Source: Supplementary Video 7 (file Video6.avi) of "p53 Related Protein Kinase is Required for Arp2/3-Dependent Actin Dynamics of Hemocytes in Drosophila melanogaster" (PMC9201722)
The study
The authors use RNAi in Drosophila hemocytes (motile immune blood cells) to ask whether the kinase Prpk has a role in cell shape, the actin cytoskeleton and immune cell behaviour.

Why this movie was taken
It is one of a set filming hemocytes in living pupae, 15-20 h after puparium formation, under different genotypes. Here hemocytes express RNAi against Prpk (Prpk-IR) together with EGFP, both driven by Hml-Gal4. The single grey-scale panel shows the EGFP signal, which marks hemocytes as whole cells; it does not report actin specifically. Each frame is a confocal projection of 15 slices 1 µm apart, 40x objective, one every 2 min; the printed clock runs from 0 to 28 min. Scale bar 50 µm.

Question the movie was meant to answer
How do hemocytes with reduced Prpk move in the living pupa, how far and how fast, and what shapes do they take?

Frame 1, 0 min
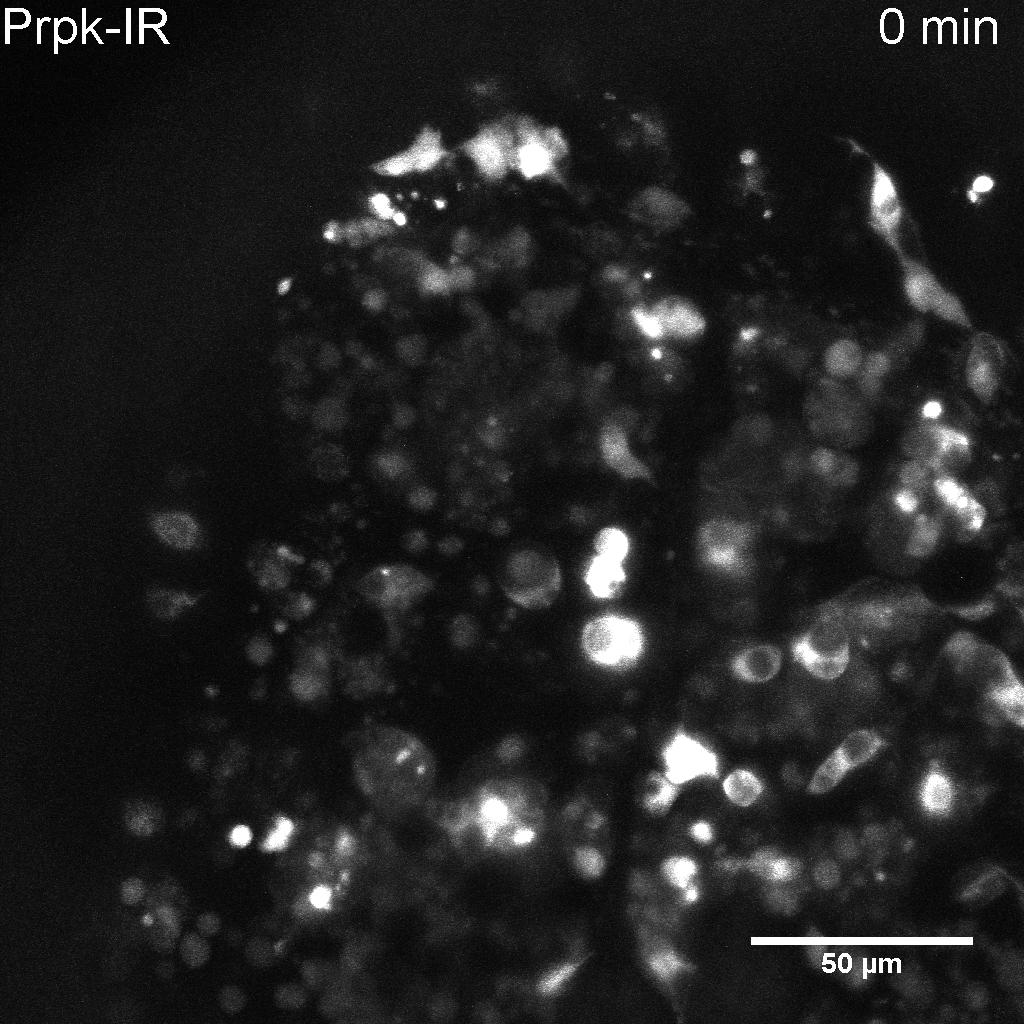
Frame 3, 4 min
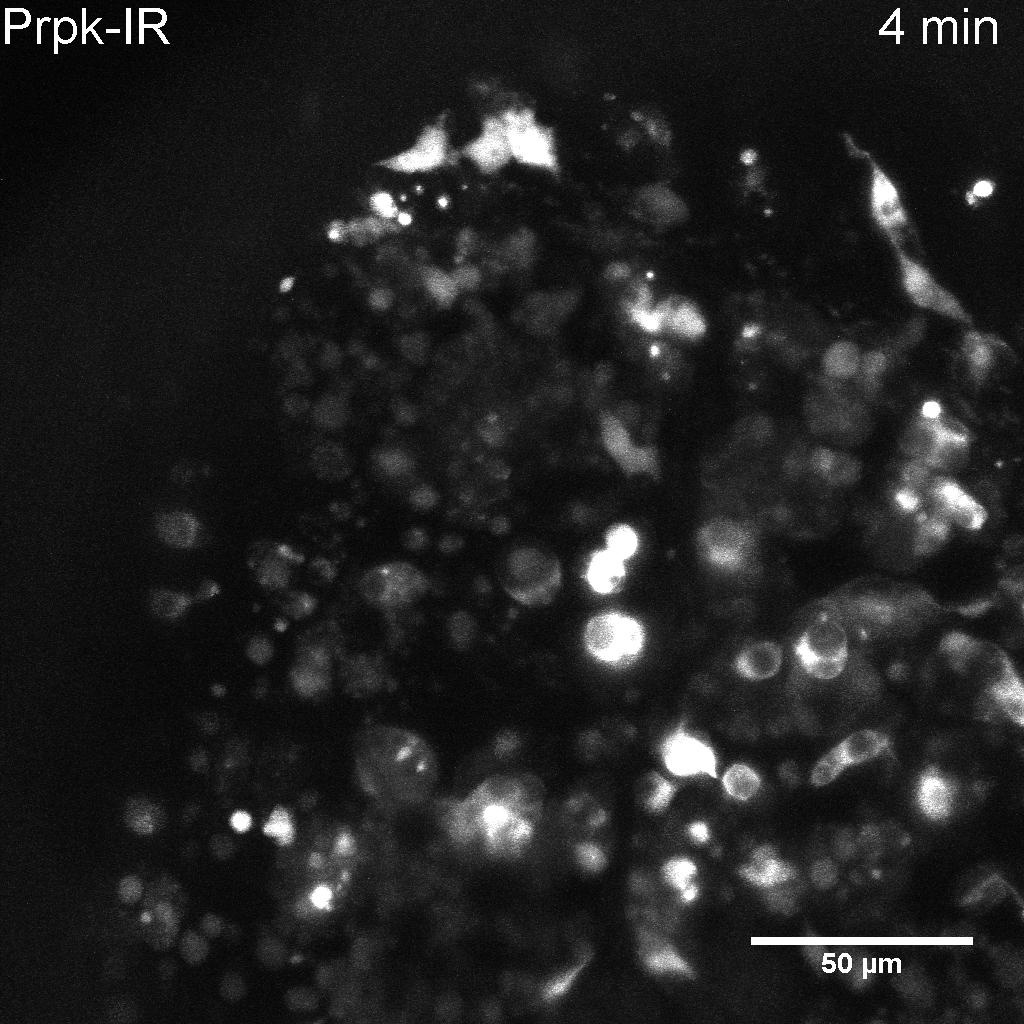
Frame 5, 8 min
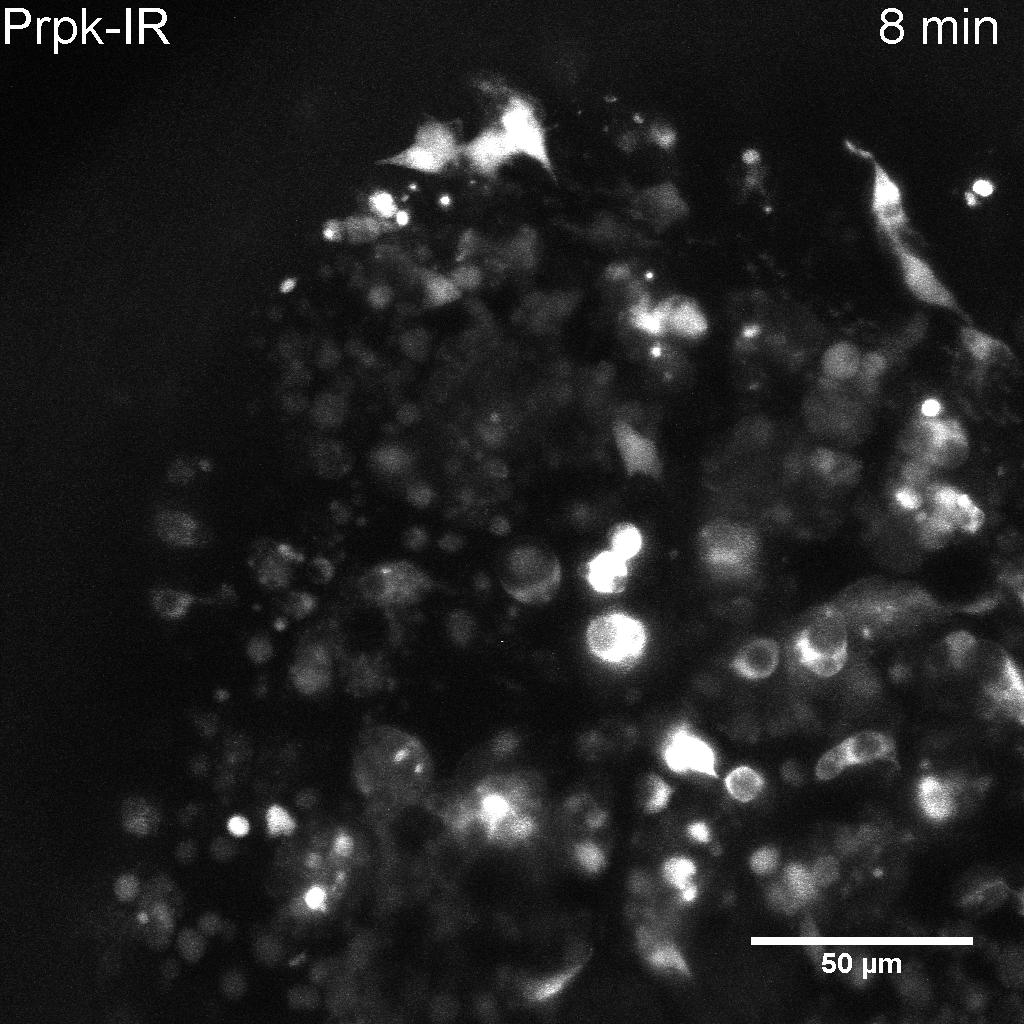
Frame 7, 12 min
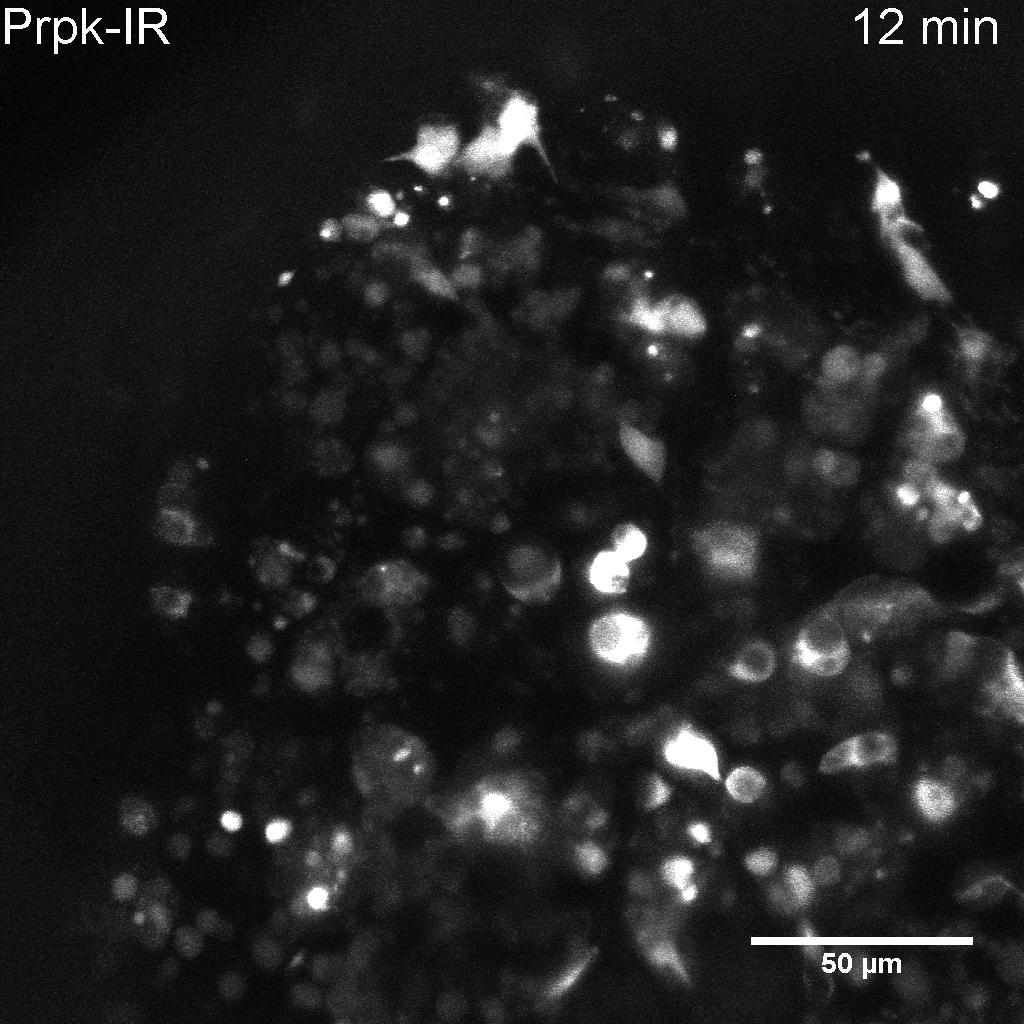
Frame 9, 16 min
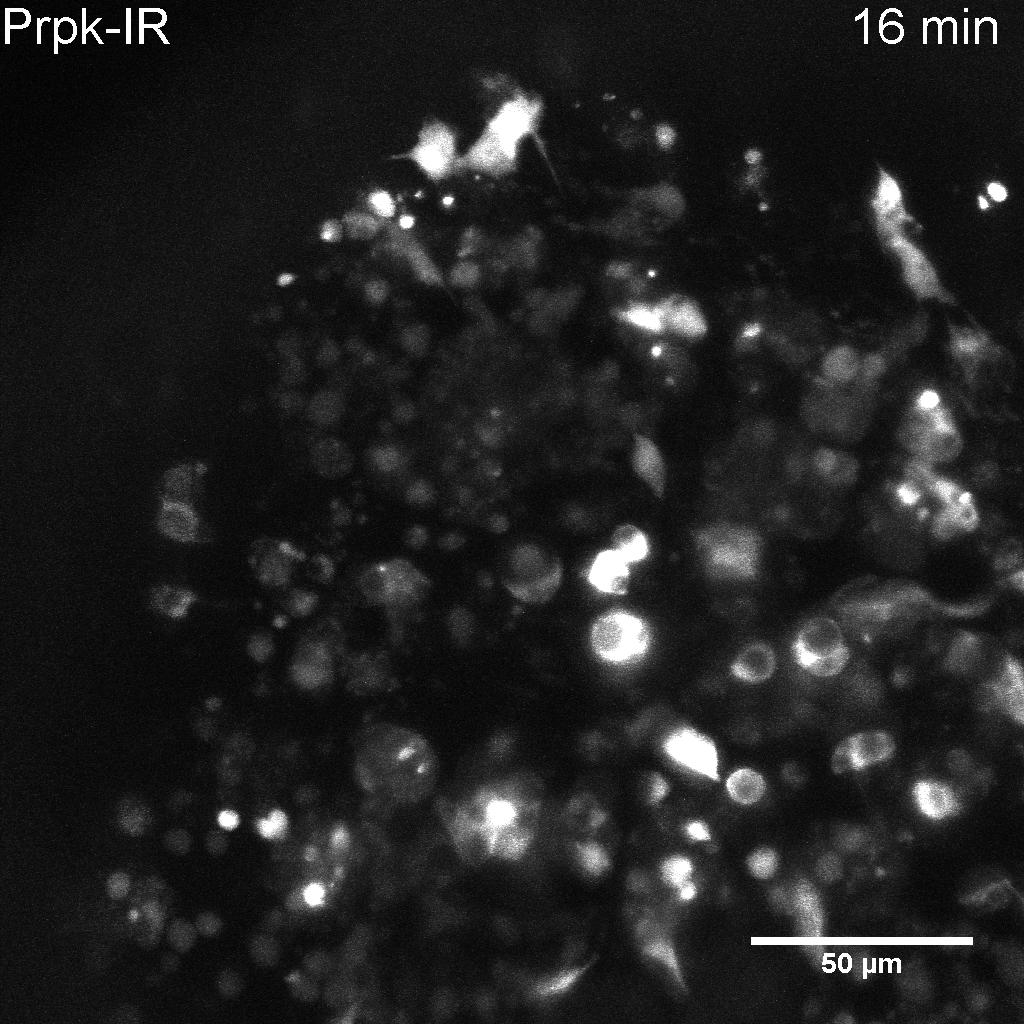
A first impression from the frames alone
Motility may vary inversely with reporter level, giving a possible internal RNAi dose series. Three of the four cells with clear net travel are dim or intermediate in EGFP, while most saturated bodies stay in place. Hml-Gal4 drives both EGFP and the Prpk hairpin, so EGFP could be a rough per-cell proxy for knockdown strength. Dim travellers could then be the least depleted cells, and the one pupa would contain its own graded comparison. The brightest marginal cell is a clear counterexample. Depth, cell thickness and rounding also alter projected brightness, so this is a hypothesis from few cells.

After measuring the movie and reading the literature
Brightness and blood cell movement: link not shown
In one living fly pupa whose blood cells carry an RNAi against the kinase Prpk, three of the four farthest-travelling cells are dimmer than average, but the difference is no larger than chance would give and the film cannot tell whether brightness reflects knockdown strength.

The decisive tests for a dose series, per-cell Prpk protein and depth-corrected EGFP, cannot be run on this projection movie. The broadest test I could run also proved insensitive. When I injected a strong inverse relation (-0.58) into the real frames, pooled automated tracks gave +0.09, because many dim static bodies, probably fat body, swamped it. My near-zero automated correlations therefore do not rule the idea out.

What is seen is four hemocytes travelling about 18, 14, 10 and 9.5 µm in 28 minutes, with field drift below 1 µm. Three are below median brightness and one is saturated; three or more of four would fall there by chance in 30% of draws. Among 25 cleanly followed bodies, 3 of 12 dim and 1 of 13 bright ones travel at least 9 µm, and the correlation is -0.11 with an interval of -0.49 to 0.27. A larger set of 34 gives -0.25 (p=0.16) or -0.31 (p=0.07, mostly first-frame intensity). A nine-cell round subset reaches -0.70, p=0.04, uncorrected; unsaturated cells give +0.06. At n=34 a true -0.3 would be detected only 36% of the time. A weak inverse trend is thus neither shown nor excluded.

Some results lean towards the first reader. Only 1 of 19 of the brightest automated tracks moved over 5 µm, against 11 of 57 dimmer ones. The Prpk-IR plus Rab35 movie, the only other one with this hairpin, gives -0.41 (n=28, p=0.03), or -0.43 (n=13, p=0.14) when filtered strictly. But Arpc4-IR is also negative at the loose filter, and unsaturated control cells lean negative, so the sign is not specific to Prpk knockdown.

Brightness is a poor gauge at the top: 11 of 13 of the brightest bodies are at least 30% saturated, one through a track swap. Most cells keep steady brightness, but signal round two left-edge cells about doubles during the film; depth change is inferred.

The source paper plots speed by genotype and draws tracks on dim and bright cells in this same field, without relating reporter to speed (Figure 5; Figure S7). The nearest opened work explains residual movement by incomplete RNAi (PMC3744071), and pupal hemocytes are heterogeneous without RNAi. I conclude that this is a four-cell impression, with no demonstrated dose series.

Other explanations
(1) A real weak inverse trend from geometry or cell state: rounded or dying bodies are thick, bright and static. About 0.28. For: round subset -0.70 (n=9), negative signs in Arpc4-IR and Prpk-IR+Rab35 at loose filters and in unsaturated control cells. Against: elongation does not predict travel (0.05) and correcting for it leaves -0.25 (n=34).
(2) Graded RNAi dose reported by EGFP. About 0.07. For: shared Gal4; incomplete RNAi is recognised in pupal hemocytes (PMC3744071); the same-hairpin movie leans negative (n=28, p=0.03 loose; n=13, p=0.14 strict). Against: 1 of 4 travellers is among the brightest; 11 of 13 brightest bodies are saturated; similar signs occur without this hairpin. No Prpk measurement.
(3) A motile hemocyte subtype with low reporter. About 0.05. For: motile subtypes exist (PMC10560556). Against: nothing in this channel identifies them.

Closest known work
Nearest opened: PMC3744071. Same: RNAi slows early pupal hemocytes and leaves residual movement, attributed there to incomplete loss. Differs: in passages read, no per-cell reporter level against speed. What would be left as new is that per-cell relation, and it is not shown here.
PMC12393715 (opened): pupal hemocytes are heterogeneous in motion without RNAi; nuclear marker, no brightness relation in passages read.
PMC10560556 (opened): small, highly motile PSC-like pupal cells distinct from Hml-positive plasmatocytes.
PMC7005108 (abstract only): larval plasmatocytes vary in Hml expression.
PMC9201722 (source, opened): genotype means. Five searches found no paper relating EGFP level to speed within RNAi hemocytes.

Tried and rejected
Pooled automated correlation as proof of no relation: rejected after real-background injection; the earlier clean-background control (n=93, -0.32 recovered as -0.30) was too easy. Drift: rejected, under 1 µm. Bleaching: rejected, mean 34.3 to 33.7. Elongation as driver: no relation (0.05). Merged-cell centroids: several swaps, replaced by eye or excluded. First automated run gave no output. Label "not real" here means not demonstrated, not proved absent.

